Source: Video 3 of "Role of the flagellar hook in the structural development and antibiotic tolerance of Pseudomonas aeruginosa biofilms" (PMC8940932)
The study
The authors grow biofilms of P. aeruginosa MPAO1 wild type and of a mutant lacking the flagellar hook gene flgE, and compare their adhesion, biofilm growth and response to antibiotics in microtiter plates and under flow.

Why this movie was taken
It is the wild-type half of a wild type/mutant pair. A biofilm grown for 40 h on glass in a microfluidic chamber in M9 medium at room temperature is then given flowing M9 with 12 µg/mL gentamicin and 3 µM propidium iodide (PI). The same field is shown twice: left, PI fluorescence (shown in orange), which marks membrane-damaged cells and can also stain extracellular DNA; right, bright field. The printed clock runs from 0 to 22.8 h over 15 frames; 0 is presumably the start of treatment. Scale bar 100 µm. In the paper's related figure the flow is from left to right; the direction is not marked here.

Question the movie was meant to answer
Does a wild-type biofilm change in PI staining, structure or coverage during about a day of gentamicin flow, and if so when and where?

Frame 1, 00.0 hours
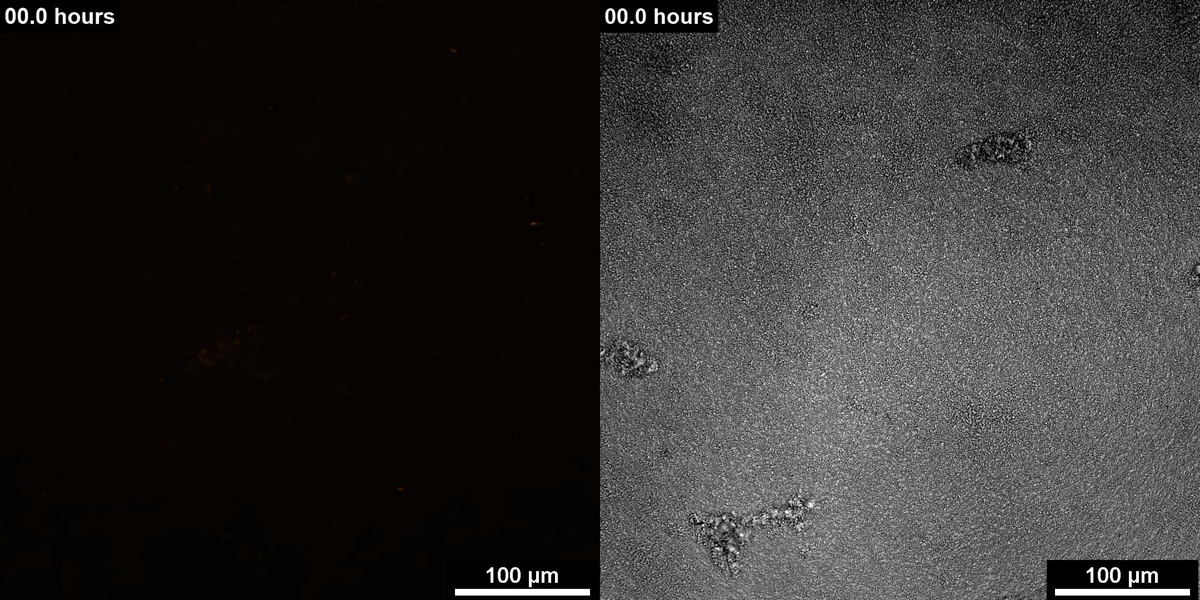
The system is a wild-type *P. aeruginosa* biofilm: rod-shaped cells, each normally carrying one polar flagellum, that have settled on glass and embedded themselves in a matrix. In this species that matrix is known to contain polysaccharides, proteins and extracellular DNA. Flow brings nutrients and carries away waste and loose cells. The hook protein FlgE, present here, couples the flagellar motor to its filament, so this strain is the reference for the hookless mutant.

The experiment now adds gentamicin, a cationic aminoglycoside. In other work, such drugs bind the 30S ribosome and cause mistranslation, and faulty proteins can then make the membrane leaky; how far uptake and killing depend on membrane voltage is debated (PMC7406350). Slow metabolism and drug binding by matrix polyanions can delay killing. PI is excluded by intact membranes, so it reports late membrane damage rather than ribosome inhibition itself. It also binds exposed DNA: in biofilms of other bacteria, most cells stained with PI although about two thirds were metabolically active (PMC6482146).

At 0 h the biofilm is a nearly confluent, finely granular lawn with a few coarse aggregates tens of micrometres across, probably denser or thicker clusters. PI staining is almost absent, with scattered single-cell specks, one faint patch in the lawn and a few smaller, fainter ones, while the aggregates themselves are unstained. Most cells therefore probably have intact membranes, although PI may only just have arrived and has perhaps not yet equilibrated through the biofilm.

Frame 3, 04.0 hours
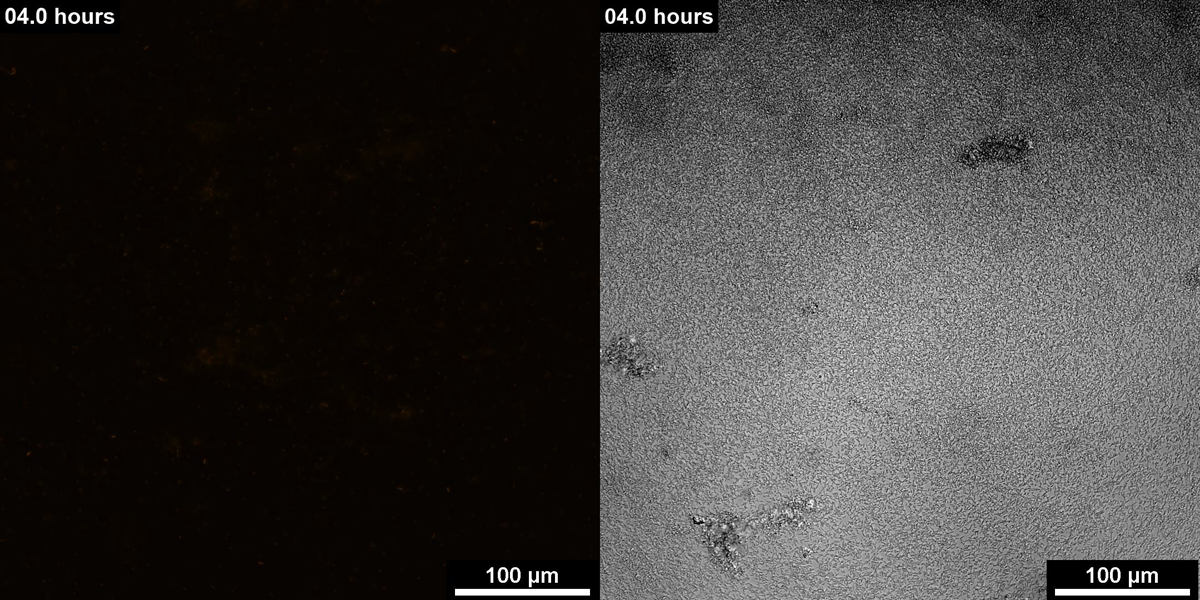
The lawn is thinning before most of its cells show membrane damage. Over these 4 h its tightly packed grain opens progressively into short rods with small clear gaps between them, most plainly in the central and lower lawn, while the large aggregates stay anchored with only modest changes in outline. The lawn also passes steadily more light, as a thinner layer would; in the companion growth movie, without drug, the wild-type lawn darkens as it thickens. Loosely held upper cells are probably leaving with the flow. If gentamicin has already slowed protein synthesis and division, that loss is no longer replaced by growth, though active dispersal or ordinary shear could also contribute, and a small focus or lamp change may exaggerate the opening.

PI staining rises only slightly: the patches present at the start persist, more faint ones and specks join them, and a weak haze, first detectable at 2 h, covers the upper aggregate, while the other large aggregates remain almost unstained. A few cells have probably become permeable, or PI is reaching matrix DNA. Low PI does not show that the remaining cells are unaffected, since ribosome inhibition can precede leakage, and dead cells may have washed away.

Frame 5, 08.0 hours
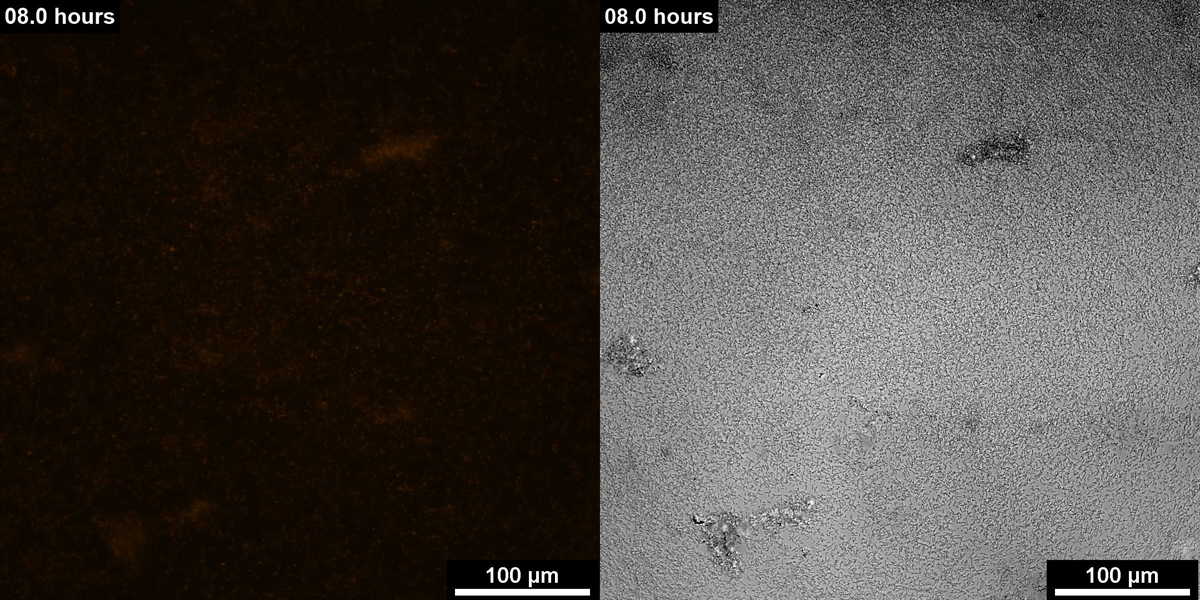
Two responses now run together: the lawn's cells are falling still, and membrane damage is starting to spread. Rods increasingly keep the same places from one image to the next, whereas in the untreated wild-type growth movie a dense lawn loses almost all of its pattern within 2 h. Division and surface movement have therefore probably slowed, as expected if gentamicin is blocking protein synthesis, though loss of shifting upper cells would also steady the pattern.

PI staining, slightly higher at 6 h and clearly higher by 8 h, appears as many cell-sized specks across the lawn and as diffuse haze over the upper, left and lower aggregates, the last two of which had been almost unstained. The hours of delay fit mistranslated proteins accumulating before the envelope leaks, although slow PI penetration could add to it. The aggregates' stronger haze need not mean more frequent death: they probably stack more cells and matrix DNA in the light path.

The lawn keeps loosening, with wider gaps between rods toward its lower half, yet it still covers most of the glass and the large aggregates hold their places. In the lower lawn, a small rough cluster and a faint band beside it become more distinct, perhaps loosened or redeposited material along the flow.

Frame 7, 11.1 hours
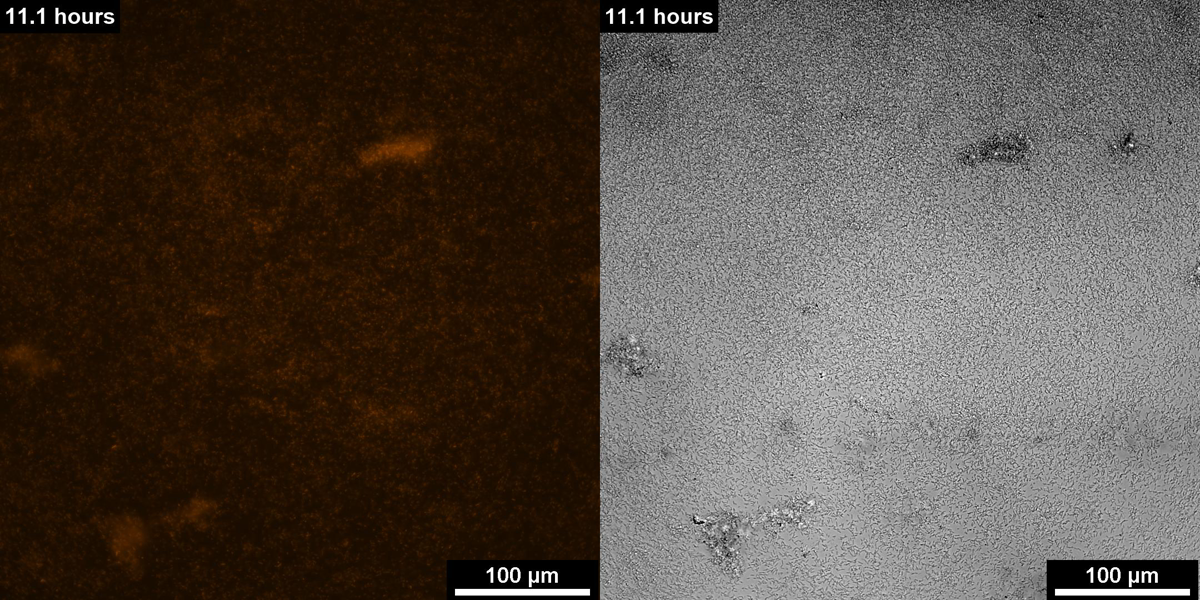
Membrane failure is now a lawn-wide process and is speeding up: PI gains per hour at 9–11 h are nearly twice those at 6–8 h, as cell-sized specks multiply and merge into a patchy network. The aggregates that were already hazy brighten too, the upper one most. This fits gentamicin damage accumulating in many cells until their envelopes leak. Part of the general rise, including between specks, may instead be out-of-focus cells, PI binding DNA released by lysed cells, or free dye. Less-stained patches remain, perhaps sparser or made of cells still intact.

The large aggregates stay put and most of the glass is still covered, but the lawn goes on thinning. In the lower lawn distinguishable rods fall by about 14% from 8 to 11.1 h and clear gaps widen, while the denser upper lawn stays closed. Some rods have probably washed away; others may only have faded as leaky cells lost contents. Material is also being redistributed: a small cluster appears in the lower lawn by 9.1 h and stays, and a compact clump sits beyond the upper aggregate by 11.1 h, near an earlier smudge. These are probably detached pieces recaptured from the flow. The new upper clump shows little PI above the lawn around it, so it may carry mostly intact cells.

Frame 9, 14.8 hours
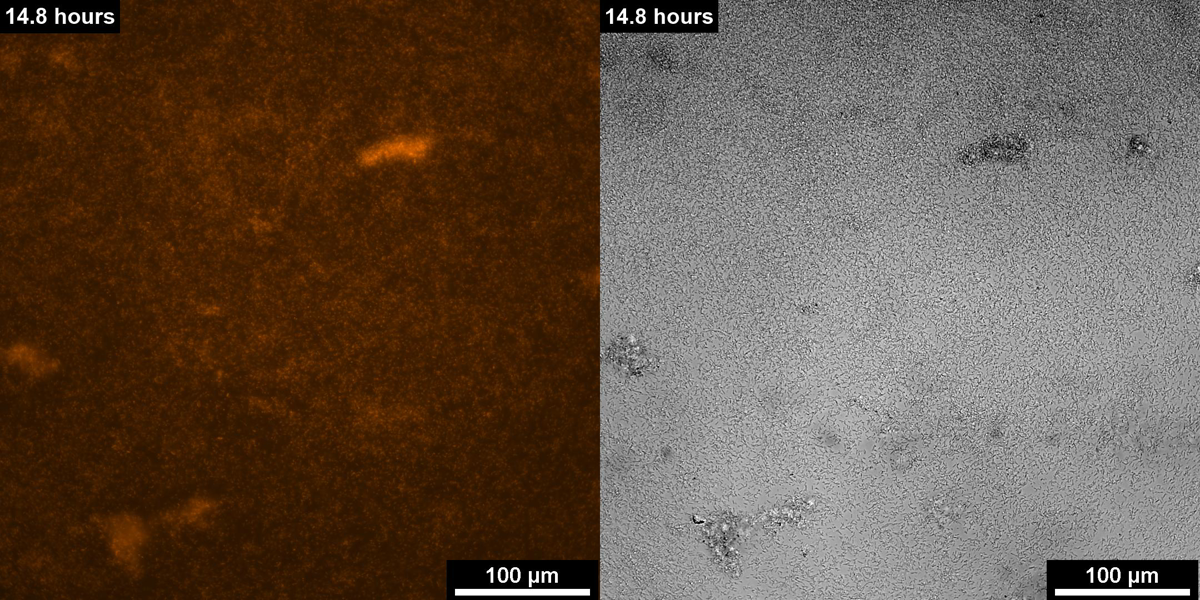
Membrane failure keeps spreading at a nearly constant hourly rate, slightly above that of the last interval, with no plateau yet. The PI increase now includes the spaces between cell-sized specks, so formerly dim gaps fill in. More cells are probably becoming leaky, but part of this diffuse component may be PI on released DNA, out-of-focus cells or background dye. The upper aggregate remains strongest, with the left and lower ones also brighter, so thickness has not kept PI-accessible damage out of them.

The lawn slowly loses cells while those that remain hardly move: gaps keep opening in its lower part, where about another 14% of distinguishable rods go, and the surviving pattern of rods is more constant between images than before. The large aggregates keep their outlines, so the matrix still holds them as permeability rises. Smaller patches instead shift the same way: faint lower-lawn clusters by roughly 15–35 µm and the low-PI clump beyond the upper aggregate by about 10 µm. They are probably loosely tethered material creeping downstream, which matches the flow in the related figure; so the small lower clusters were less firmly settled than my last note implied.

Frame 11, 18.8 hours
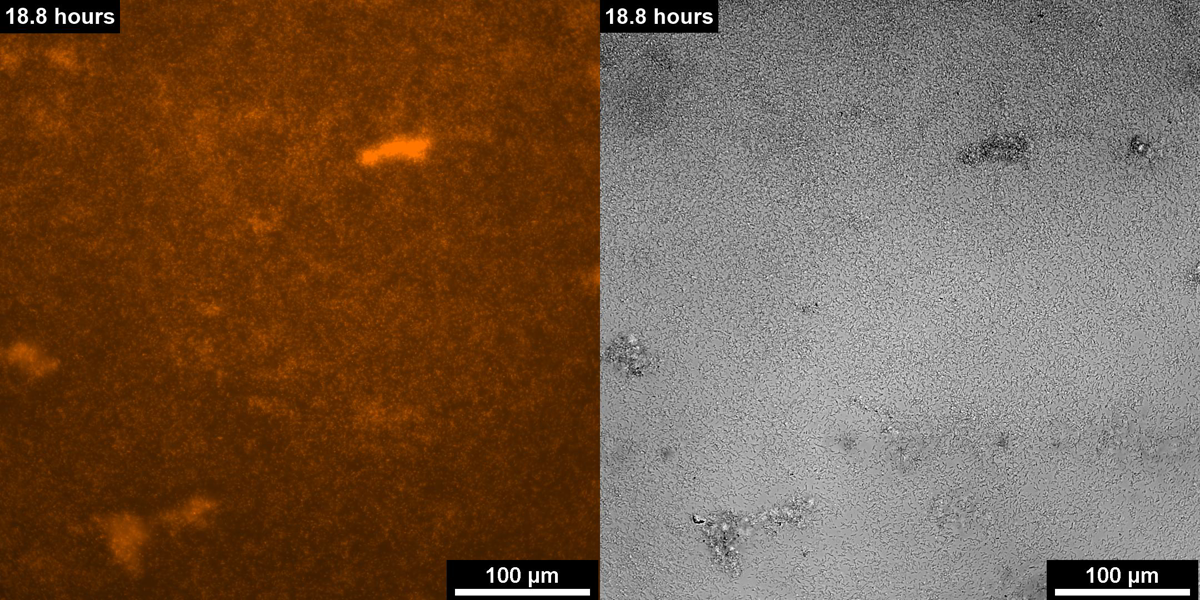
Membrane failure continues to build at about the same hourly rate, neither speeding up nor levelling off, across the lawn and in the aggregates alike. The PI rise is now largely diffuse, so cell-sized specks stand out less from the spaces between them. Leaky cells have probably become crowded enough in the signal to blur together, and lysed cells may be leaving DNA in the matrix, but out-of-focus light and free dye could look the same. The upper aggregate has reached the display limit over much of its area, so a plateau there could not be seen.

The biofilm is eroding slowly rather than breaking up. The large aggregates hold, and most rods keep their positions between images, which suggests little growth or crawling. Distinguishable rods still drop by several percent, and the lower lawn's clear gaps widen a little more. A small lower-lawn cluster creeps another 10–15 µm downstream, while the clump beyond the upper aggregate hardly moves and has PI only marginally above the lawn. That clump may shelter intact cells, or contain little stainable DNA.

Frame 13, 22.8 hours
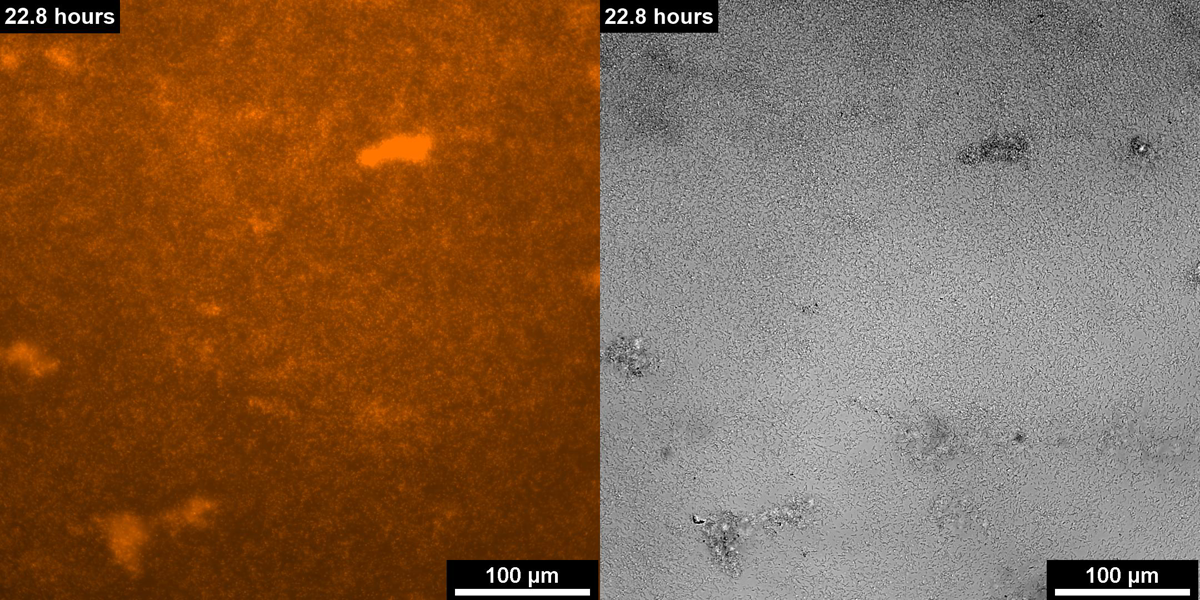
Membrane failure is still building when the record ends, only slightly slower per hour than before, and the biofilm has been thinned but not taken apart. PI rises at 20.8 h and again at 22.8 h without a plateau, so by now many cells are probably leaky and PI-bound DNA may be accumulating, with out-of-focus light and free dye still possible contributors. The denser upper lawn gains PI about twice as fast as the sparse lower lawn. Fewer cells and less matrix in the lower lawn probably explain this, since fixed uneven illumination would not by itself widen the ratio. The upper aggregate's PI area looks broader while its bright-field outline holds, so this is probably display saturation rather than growth.

The remaining rods are almost motionless, yet their number still falls: about 11–14% fewer are distinguishable than at 18.8 h, through washout, lysis or fading. Flow also rearranges loose material. One lower-lawn smudge creeps until 20.8 h, then is gone by 22.8 h as a denser rough patch appears about 60 µm downstream, where it has probably lodged on or beside loose material already there. The large aggregates hold, so permeable cells can stay anchored while the lawn between them erodes gradually. PI cannot tell how many cells remain viable.

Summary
A wild-type *P. aeruginosa* biofilm, cells held on glass by a self-made matrix, meets flowing gentamicin. In other work aminoglycosides cause mistranslation, and faulty proteins can then make the membrane leak (PMC7406350); PI reports only that late step, or exposed DNA. At 0 h a dense, nearly confluent lawn with a few large aggregates is almost PI-free. By 4 h the lawn loosens, probably as loosely held cells leave without being replaced, while PI hardly rises. By 8 h the remaining rods increasingly keep their places, which suggests that growth and movement have slowed, and PI marks scattered cells and faintly marks the aggregates. PI gains accelerate to about 11 h, then continue at a nearly constant hourly rate to 22.8 h, becoming diffuse as leaky cells crowd together and, probably, released DNA accumulates; out-of-focus light and free dye may contribute. The lawn goes on thinning throughout, most in its lower part. The large aggregates persist, while small clumps arrive, creep and lodge elsewhere from about 9 h. Membrane failure therefore accompanies slow erosion, not break-up, of the biofilm.

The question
Mostly answered for timing and place. PI staining clearly changes: nearly absent at 0 h, about a tenth of its final rise at 8 h, a quarter at 11.1 h, half at 14.8 h, and still rising at 22.8 h. It is strongest in the upper aggregate and, late on, weaker in the lower lawn. Structure changes in the lawn: it opens fastest between 0 and 8 h but keeps opening to the end, and small clumps appear or move (9.1–22.8 h), while the large aggregates stay. Coverage falls gradually: from 8 to 22.8 h distinguishable rods drop by about 40% in the lower lawn and 25–30% in the centre, though some may have faded rather than left; most of the glass is still occupied. The movie cannot count dead cells, separate leaky cells from DNA, or attribute the changes to gentamicin without an untreated flow control of the same age. In the mutant half, PI rises later and is still accelerating at the end, over a thicker, patchier biofilm, but one field each and unknown display scaling do not establish a role for FlgE.

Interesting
First, the lawn stills and loosens before most PI appears. In the companion untreated growth movie the dense wild-type lawn reshuffles within 2 h and grows darker, whereas here it brightens and its pattern of rods becomes steadily more constant. Arrest of growth and movement by blocked protein synthesis is the likely reading; loss of shifting upper cells, dispersal, shear or focus could contribute. I am fairly sure of the order, less of the cause; an untreated 40-h flow control, a growth reporter and effluent cell counts would separate them.

Second, late-arriving material carries little PI. The clump beyond the upper aggregate (11.1–22.8 h) is only slightly above the surrounding lawn, and the rough lower-lawn patch at 22.8 h adds no PI peak. They could carry intact, possibly tolerant cells, or DNA-poor matrix. The mismatch is fairly clear, survival is a guess; a constitutive fluorescent protein, confocal imaging and regrowth of collected clumps would test it.

Third, the large aggregates stain unequally: before saturation the upper one exceeds its surroundings two to three times as much as the left and lower ones do. They may differ in thickness, matrix DNA or drug exposure. The difference is clear, its cause is not; confocal stacks, a DNase treatment and labelled gentamicin would help.

